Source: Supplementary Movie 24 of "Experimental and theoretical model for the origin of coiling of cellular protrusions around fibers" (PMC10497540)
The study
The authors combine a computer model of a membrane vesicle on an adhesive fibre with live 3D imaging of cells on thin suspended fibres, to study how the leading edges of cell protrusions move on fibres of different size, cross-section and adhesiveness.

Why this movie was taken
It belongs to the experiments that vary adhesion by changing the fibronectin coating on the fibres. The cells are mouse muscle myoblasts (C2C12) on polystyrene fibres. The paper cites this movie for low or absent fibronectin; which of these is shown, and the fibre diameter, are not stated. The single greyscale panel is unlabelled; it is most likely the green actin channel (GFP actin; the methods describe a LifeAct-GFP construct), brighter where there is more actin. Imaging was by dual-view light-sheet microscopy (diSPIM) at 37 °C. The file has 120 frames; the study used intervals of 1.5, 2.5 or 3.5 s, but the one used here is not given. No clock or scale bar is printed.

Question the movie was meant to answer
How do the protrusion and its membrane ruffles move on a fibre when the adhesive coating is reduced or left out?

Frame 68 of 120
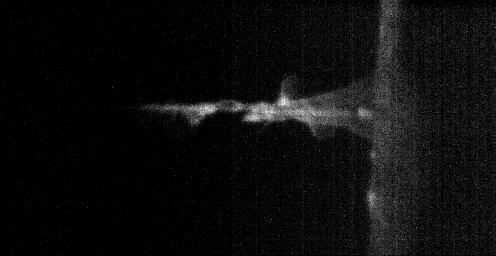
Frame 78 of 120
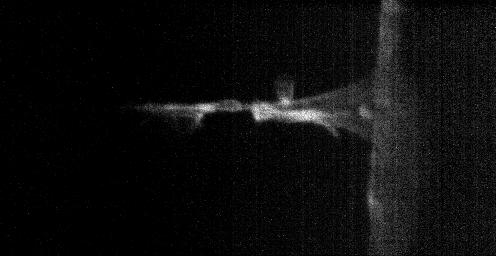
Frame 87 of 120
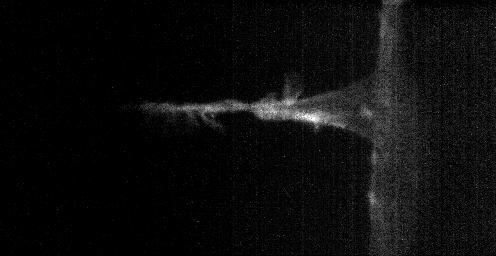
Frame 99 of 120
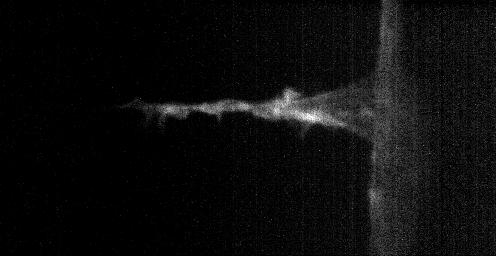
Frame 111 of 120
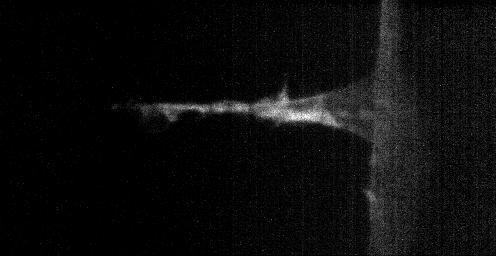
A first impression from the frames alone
A lens-shaped segment with a dim core fills in, and the process later becomes beaded. Seen: around frames 62-79 the segment beside the waist looks like a shallow lens with a dimmer middle and brighter margins. It becomes more even and thicker by about 89-103. Several roughly evenly spaced beads then appear along this stretch and stay near the same places through frame 120. The notes mention the beads but not the earlier lens. Inference: actin membrane could first form a loose sleeve around the fibre, then tighten unevenly. Pearling of a membrane sleeve, turns of a helical sheet seen in projection, or periodic contractile actin are possible. Known physics: tense tubes and films on fibres can break into regularly spaced swellings, but actin label alone does not show membrane shape.

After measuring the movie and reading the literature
Folded ruffles and bright spots along a fibre
In one cell, a thin arm gripping a fibre keeps a faint raised fold for a while and later shows four nearly steady bright actin spots; they are brighter but not fatter than the gaps between them, so nothing shows that the membrane broke into beads, and what placed the spots is untested.

The deciding tests (membrane label, cross-sections, myosin label, a second cell) cannot be run here: this is one process of one cell, and 0 of 5 other movies opened has a comparable side view. What follows separates what is seen from what is inferred.

The cell sends a narrow arm along a 200 nm fibre coated with little fibronectin. The first reader saw a lens with a dim core that filled in and later became beaded, and wondered whether a loose membrane sleeve had tightened and pearled. The events are in the pixels, but the description needs correcting.

The lens is the low bulge left after a bright arch at x about 221-231, present from about frames 20 to 40, folded down and faded. It is about 11 px wide against 7-8 px just cellward. Its dim core is slight: a 5% dip in one of three column bands and a one-sided shoulder in the others. It then brightens from 23.6 to about 34 in summed signal, without thickening: 10.9, 10.8, then 9.4 px.

The late beads are reproducible (r=0.99 between odd and even frames) and nearly stationary. There are four, separated by 37, 18 and 19 px; random placement is as even 15-57% of the time. They are brighter but not fatter (r=-0.11), and the dim gap near 228 is wider than its neighbours. That argues against pearling, though actin cannot exclude small membrane undulations. Nor was the process smooth before: it was more uneven in frames 56-79 than at the end, and part of the late contrast is gaps dimming.

Ruffle remodelling is the best general account. A ruffle root slides to x about 220 and disappears beside a stationary spot, one of four beads. Ruffle position in frames 100-110 matches final bead position better than chance after correction over five windows (p about 0.012). But the other four windows show little, the 239 bead has no predecessor, and ruffles also vanish at two gap sites where the axis dims. Only one bead (202) shows a clear exchange of ruffle for axis signal; 239 shows the opposite. So ruffle collapse does not suffice, actin transfer is not shown, and local actin patches or turns of a wrapped sheet remain open.

The paper plots ruffle angle, persistence and coiling, not axial spots. A related study already describes ruffles spiralling on suspended fibres and condensing into denser twines. What is left as new is small: four bright spots in one process, of low interest.

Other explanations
1. Local actin patches (adhesion-associated or contractile) independent of ruffles (about 22%). For: nearly stationary, bright without being wide, 239 has no ruffle predecessor, gaps lose ruffles without gaining beads. Against: the frame 100-110 ruffle-bead match. No adhesion or myosin label.
2. Turns or folds of a wrapped sheet in projection (about 13%). For: coiling is established in these cells; S2/S3 show wrapped folds; intensity-centroid r=0.54 in frames 102-111. Against: r=0.23 in 112-120; regular spacing not shown. Not excluded without the volume.
3. Pearling of a membrane sleeve (about 4%). Against: brightness unrelated to width, a dim gap wider than its beads, four peaks without demonstrated regularity. Actin cannot exclude small membrane undulations, and optical resolution could hide small diameter changes.
4. Fibre shadow or hollow sleeve for the lens: a 200 nm fibre is about 1 px at the inferred scale, against about 11 px for the segment; the dip is 5% in 1 of 3 bands.
5. Noise, drift or focus (about 1%): unlikely for the beads (odd/even r=0.99); mild softening could affect the weak dip.

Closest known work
Nearest opened: PMC7374753 (by keyword). On suspended fibres actin ruffles spiral about the fibre, advance along the cell and stratify by folding and buckling into denser twines. Same: ruffles reorganise into denser actin. Differs: twines extend outward, not stationary spots on the axis. Left as new: only a description of four near-stationary bright spots in one process.
PMC10497540 (source, opened by keyword): same cells and coiling ruffles; no axial spots in the passages and figures seen.
PMC9982589 (opened by keyword): coil width and IRSp53 at protrusion tips; no beads in the passages returned.
PMC7018976 (opened by keyword): model of beaded membrane nanotubes; true diameter beads on a free tube, unlike here. It cites Jelercic & Gov 2015 on pearling with actin (not opened).
PMC8960877 and PMC13578904 (abstracts only): twisting filopodia; actin contraction in membrane nanotubes.

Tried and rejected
Pearling: intensity-width r=-0.11 and wide dim gap. Regular spacing: not demonstrated with 4 peaks. Hollow sleeve: 5% dip in 1 of 3 bands. Thickening: width flat then lower. Every bead inherited from a ruffle, or ruffle loss sufficient to make one: contradicted by 239 and by gaps 190 and 211. Ruffle-above-axis link: none. Searches for pearling, process swellings and fibre coiling returned no report of this sequence; they cover titles and abstracts in open PMC only.

